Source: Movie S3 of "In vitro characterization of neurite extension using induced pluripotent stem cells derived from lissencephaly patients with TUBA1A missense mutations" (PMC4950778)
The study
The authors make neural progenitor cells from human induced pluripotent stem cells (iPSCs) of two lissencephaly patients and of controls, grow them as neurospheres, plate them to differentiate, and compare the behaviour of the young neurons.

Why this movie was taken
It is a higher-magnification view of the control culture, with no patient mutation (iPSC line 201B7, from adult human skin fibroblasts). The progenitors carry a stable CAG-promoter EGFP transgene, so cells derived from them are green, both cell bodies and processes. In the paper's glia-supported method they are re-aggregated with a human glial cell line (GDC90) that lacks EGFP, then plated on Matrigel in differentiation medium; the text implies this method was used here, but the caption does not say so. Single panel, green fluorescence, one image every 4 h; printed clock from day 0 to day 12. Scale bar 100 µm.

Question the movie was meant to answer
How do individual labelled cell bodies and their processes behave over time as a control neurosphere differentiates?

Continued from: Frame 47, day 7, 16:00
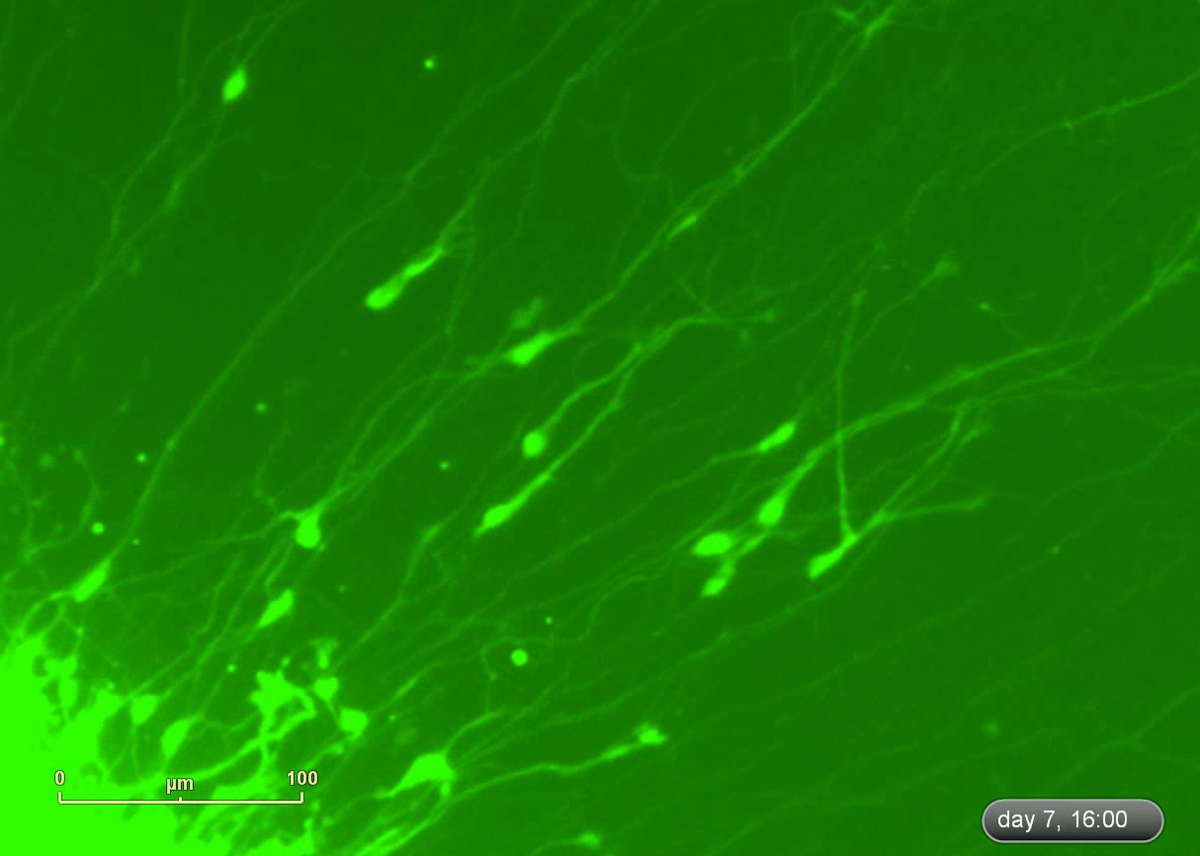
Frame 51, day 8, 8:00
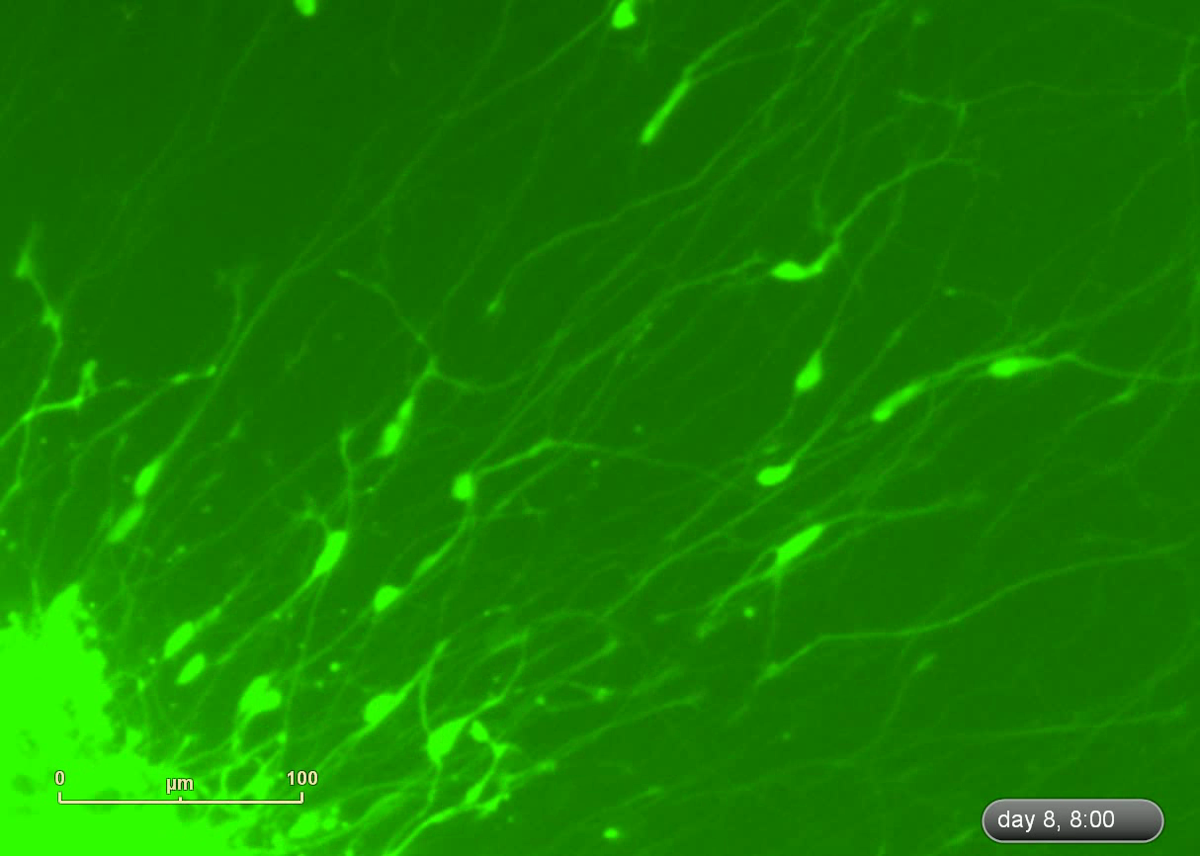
Cell bodies are dispersing farther: about 20 now lie free of the sphere, up from roughly 13–15, and the stalled leading group has broken up as its cells resume at different times. One, if followed correctly, advanced about 105 µm along a thick neurite bundle in steps of 20–35 µm every 4 h. This suggests some runs are sustained, though 4 h sampling would hide short nuclear jumps.

The cell with the long cross-stream process withdrew it by day 7, 20:00. Its soma made little net progress, while branches appeared on the sphere side and an outward process later re-formed. It is probably remodelling its polarity, with microtubules redistributing among competing processes.

Neighbours also separate readily: a soma caught up with a stationary one, then one of the pair moved on about 38 µm by day 8, 8:00 while the other stayed. A second pair, held at the sphere margin for about 8 h, then set off in file along an existing neurite, supporting neurite-guided migration.

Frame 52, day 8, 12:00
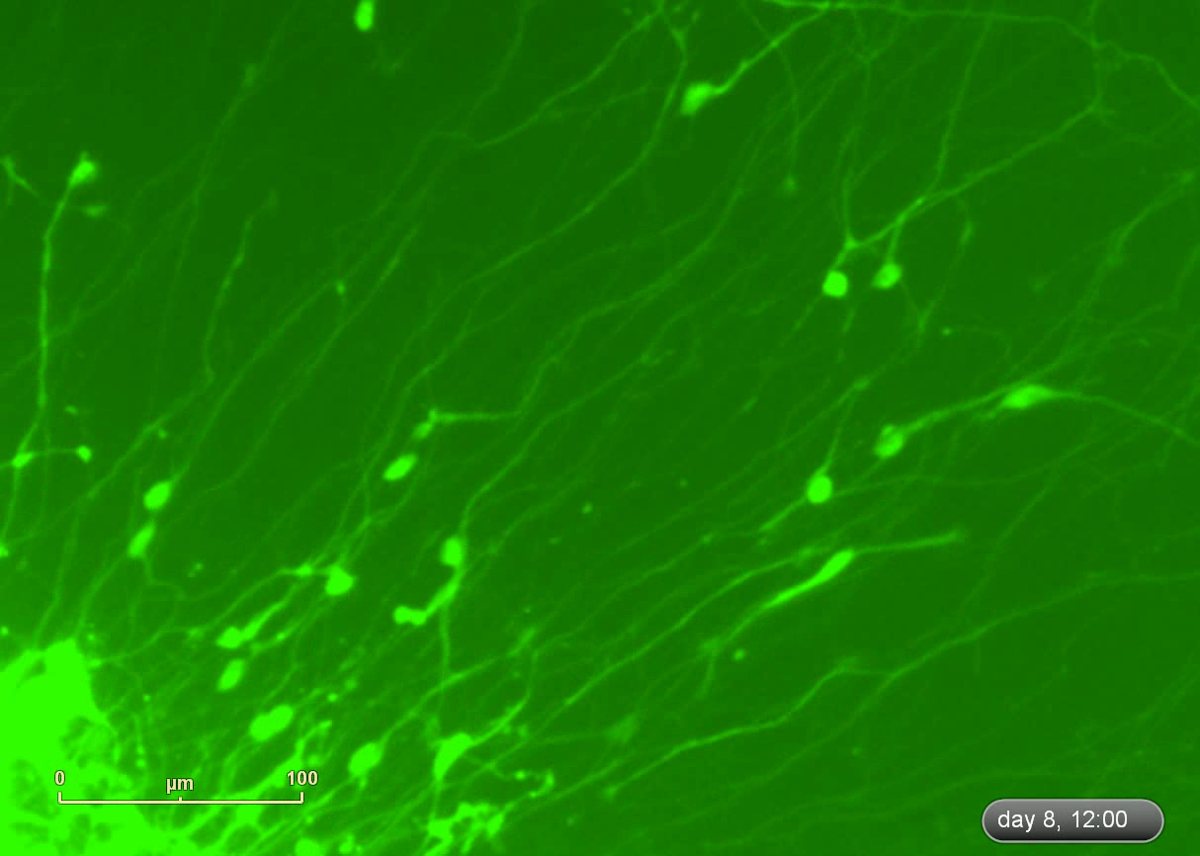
Most neurons are between nuclear jumps and are reshaping their processes, so the number free of the sphere stays near 20. Somata, neurites and the sphere's own edge all shift about 14 µm together, which is field shift, so I compare cells with their neighbours.

Movement continues in a few. A rod-shaped neuron has drawn up into a compact soma roughly 20 µm ahead of the rod's middle, behind a long leading process, as expected if actomyosin pulls in the rear after the nucleus advances. Two rounded somata now sit side by side on branches of one neurite path; at least one probably ran 40–60 µm to get there, although I cannot assign identities, and division is not excluded.

Polarity is also being revised. The multipolar outer cell has become a long bipolar spindle, whereas another neuron lost its branched outward process and slipped back about 15 µm beyond the shared shift, suggesting lost anchorage. A contorted, beaded tangle near the sphere could be a collapsing process.

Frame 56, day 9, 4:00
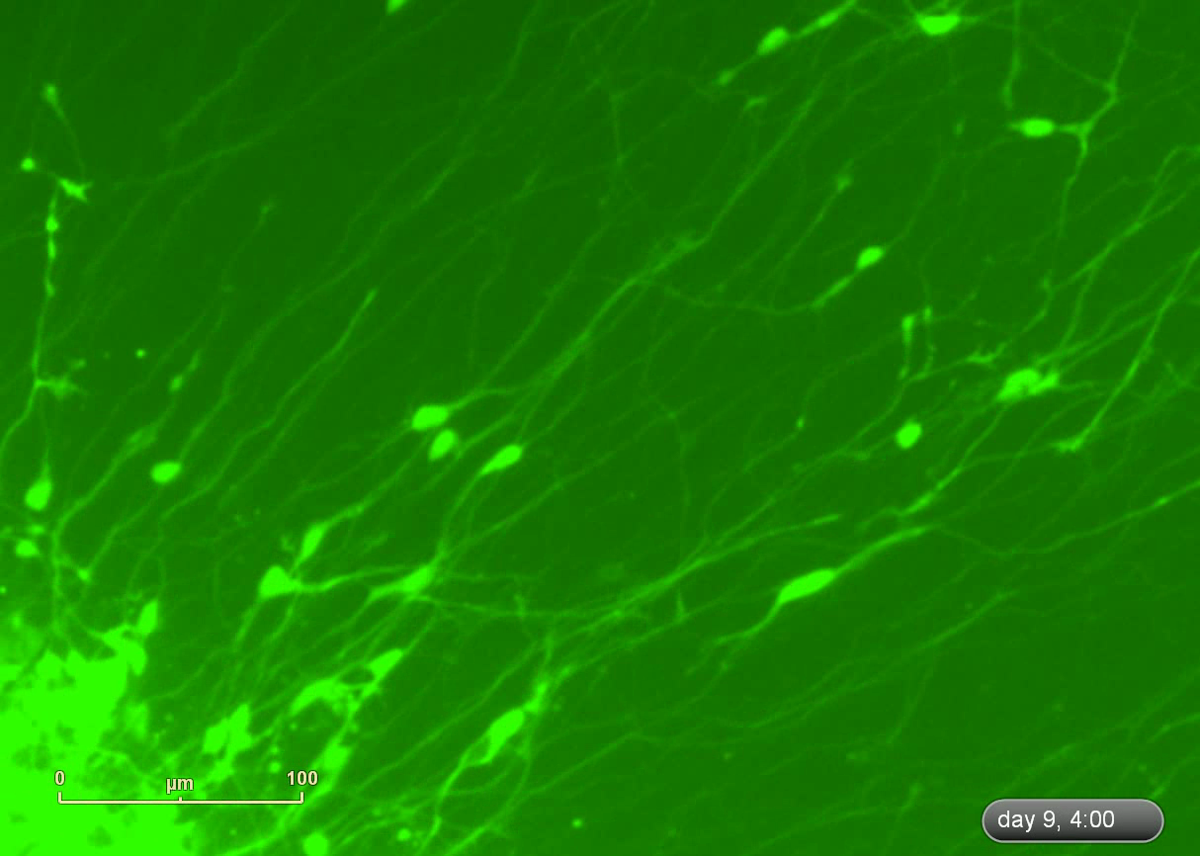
Saltatory migration has resumed, but each neuron runs on its own schedule, so groups keep forming and dissolving. A cell held near the sphere covered about 80 µm between day 8, 16:00 and day 9, 4:00, catching a soma that had hardly moved over those 12 h. A third advanced about 30 µm in the last 4 h to settle nearby. Farther out, a follower closed on its leader, and both now sit in one compact cluster.

The two rounded somata on a shared path have parted. One gained almost 90 µm and stopped behind a branched leading process, perhaps while choosing a branch. The other, if followed correctly, joined it by 20:00 and then slid back roughly 50 µm, with its main process now pointing sphereward: probably a polarity reversal. Meanwhile the long bipolar spindle made no net advance, so an elongated shape alone does not ensure nuclear movement. The tall flank neurite has become beaded, suggesting varicosities or early degeneration.

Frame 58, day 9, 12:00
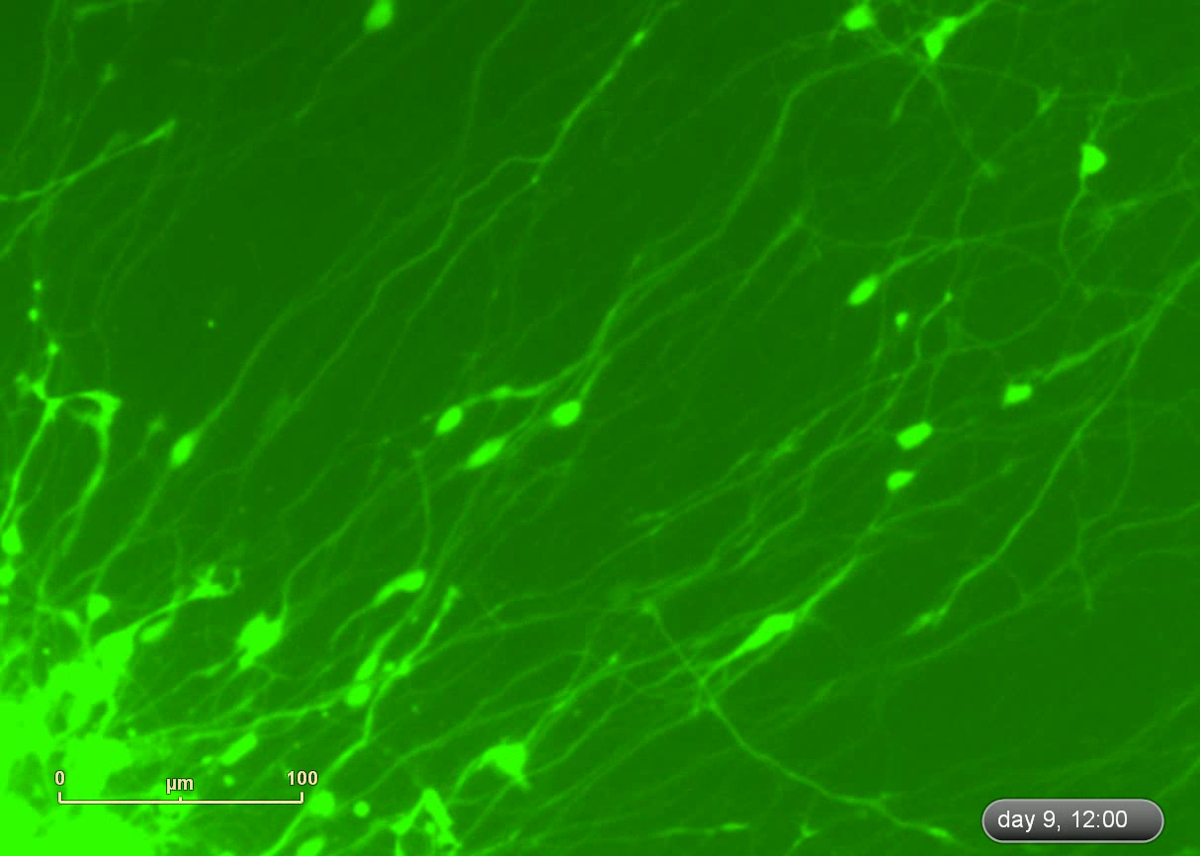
Neurons are now moving in both directions along the neurite network. The compact outer cluster has separated: one cell stayed roughly in place while its partner, if followed correctly, ran about 30 µm sphereward by 8:00 and 20–30 µm more by 12:00. Behind them, one of three grouped cells pulled about 25–35 µm ahead.

Between 8:00 and 12:00, several cells near the sphere and the long spindle slipped back about 18–28 µm, while some mid-field neurons barely moved. About 6 µm of this is field shift shared by the neurites; the rest is unequal between cells, so shrinking processes or local traction probably contribute.

Polarity remains plastic. The neuron whose main process pointed sphereward now has a long outward one, so that apparent reversal was short-lived; migrating interneurons elsewhere also reverse often and briefly (PMC11412908). The cell behind a branched process reached the fork by 8:00, and its side branch now dominates, probably by gaining more microtubules and traction.

The beaded flank neurite has broken into separate dots, supporting degeneration, while nearby a new neurite extended nearly 80 µm into view within 4 h: growth and loss coexist.

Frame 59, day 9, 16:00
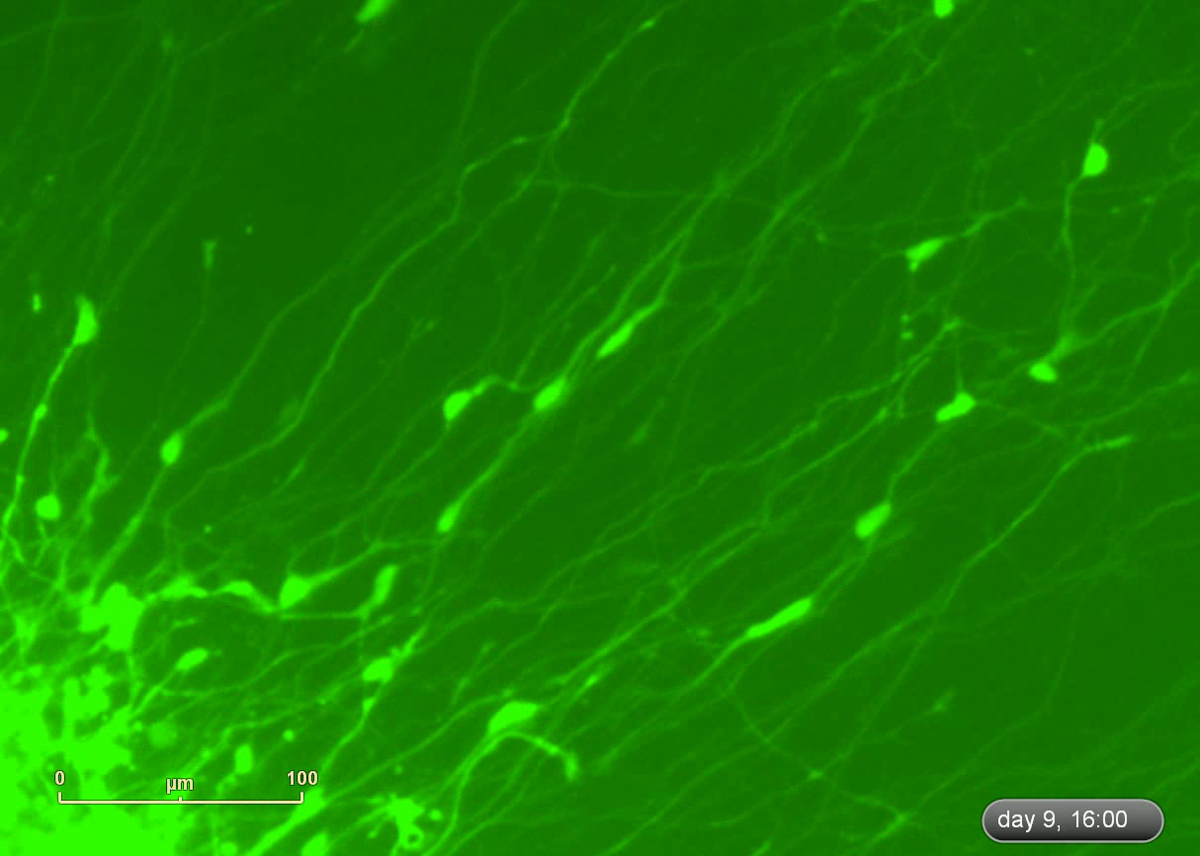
Outward nuclear migration has restarted across much of the field, so the 12:00 setback did not end dispersal. Two mid-field neurons, if followed correctly, each gained about 30–35 µm in file along one neurite bundle, while their neighbour beside them barely moved. This unequal response argues for cell-driven advance, with neurites as shared tracks, rather than field shift.

Nearer the sphere, a multipolar neuron has become a teardrop with one tapered outward process, its soma nearly 20 µm farther out relative to the neurites. Probably one process gained the microtubules and adhesion needed to lead, and the nucleus followed. The long spindle still makes little net advance.

Processes remain provisional. The flank neurite that had grown nearly 80 µm into view is gone, probably retracted. Close to it, a process now ends in a swelling roughly 35 µm farther out, either an enlarged growth cone or an arriving soma, while its hooked neighbour has thinned.

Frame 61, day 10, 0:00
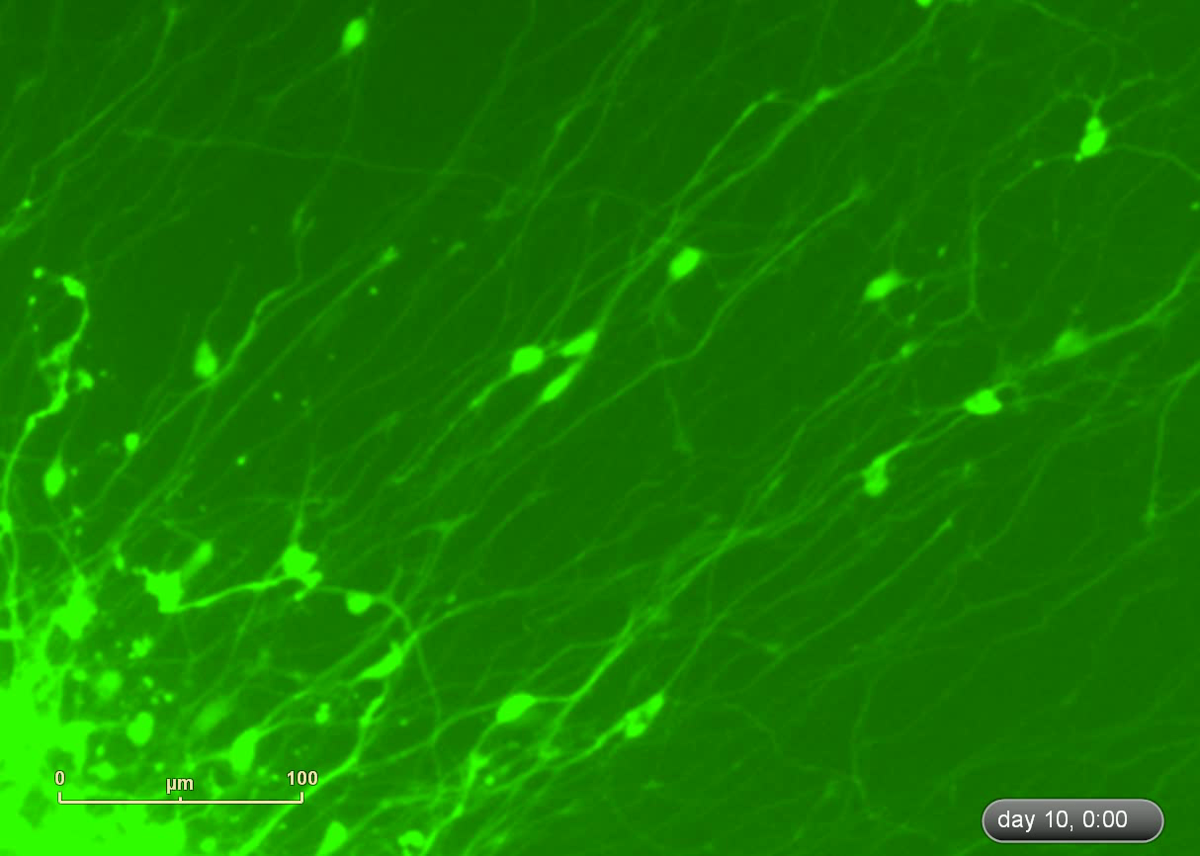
Neurons keep moving in both directions, while process breakdown increases near the sphere. In mid-field, if followed correctly, a trailing neuron covered about 50 µm in the first 4 h and 24 µm in the next. It closed on two others, one of which stopped after a 26 µm step, while the leader pulled ahead by about 40 µm in total. Unequal stop times are thus enough to form and break groups.

The long, stalled spindle has probably reversed: a compact soma now lies roughly 70 µm sphereward on the same path, after two steps of 30–40 µm. Its sphere-side process probably won microtubule and adhesive support. The teardrop-shaped neuron has become multipolar again, so its outward polarity was also temporary.

Near the sphere, a neurite-like row of beads at day 9, 20:00 is now scattered dots among rounded bodies, suggesting axonal-type fragmentation and perhaps cell death. The flank process with a swollen end has contorted and beaded, which could be partial collapse or a cell there reshaping.

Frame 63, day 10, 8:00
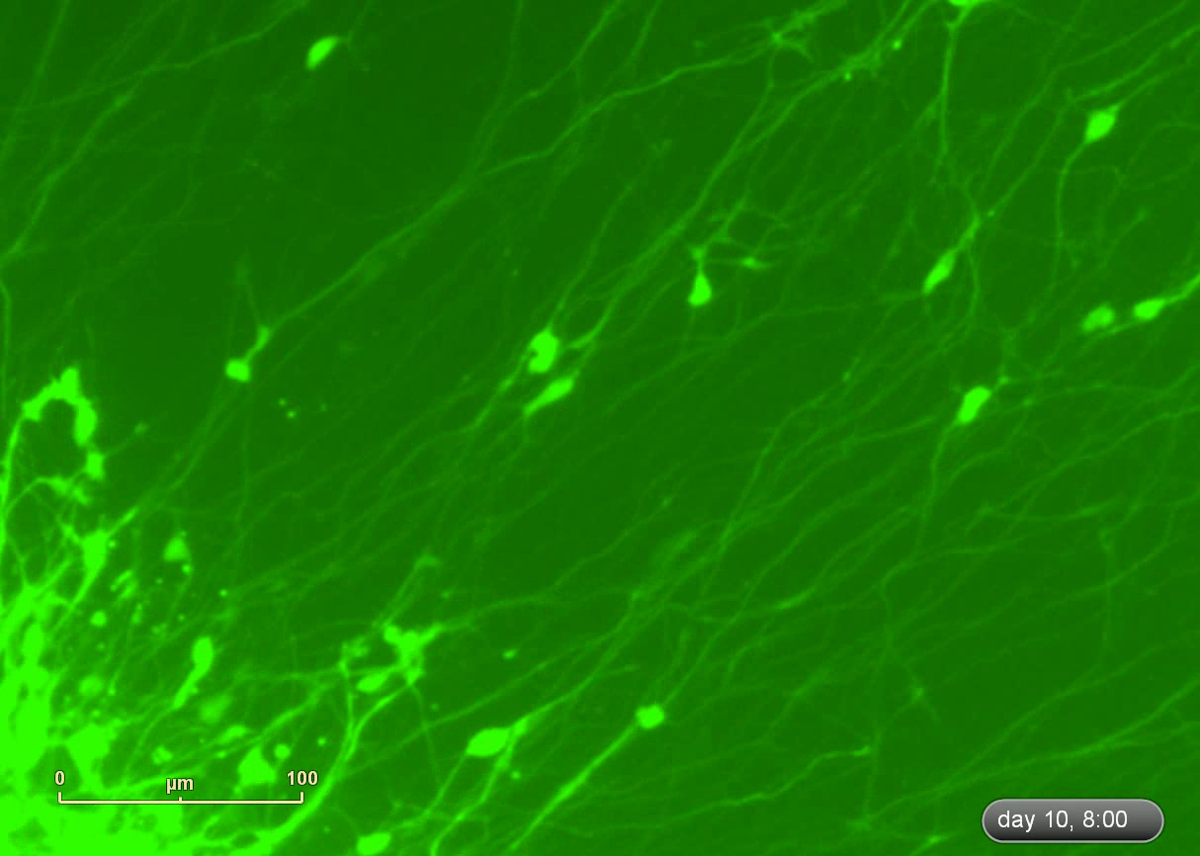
Neurons are mostly extending and testing processes, while nuclear advance is uneven. A neurite running past the inner flank neuron, and perhaps its own, ended in a bright tip at 4:00. If it is the process seen earlier, that tip gained about 100 µm in 4 h, and the shaft reaches farther by 8:00. The nearby soma moved only about 15 µm, so tip growth need not draw the nucleus along.

The mid-field trio stays grouped, and the neuron ahead has split its leading process into several branches, probably while choosing a route. An outer cell advanced about 20 µm by 4:00, then became a spindle. The soma I took for the reversed spindle stays where it had stopped through 8:00, so it is resting after its sphereward run. Farther out, the rear place in a file of somata was empty by 4:00; its cell may have moved up the file or dimmed out of view.

Near the sphere, a thick process joining two bodies was lost by 4:00. A soma with a curved tail there suggests recoil after lost adhesion. Round fragments peaked, then thinned, through clearance or drift. The contorted flank process has shortened into a thick, lumpy loop, either partial collapse or bodies and processes curling together.

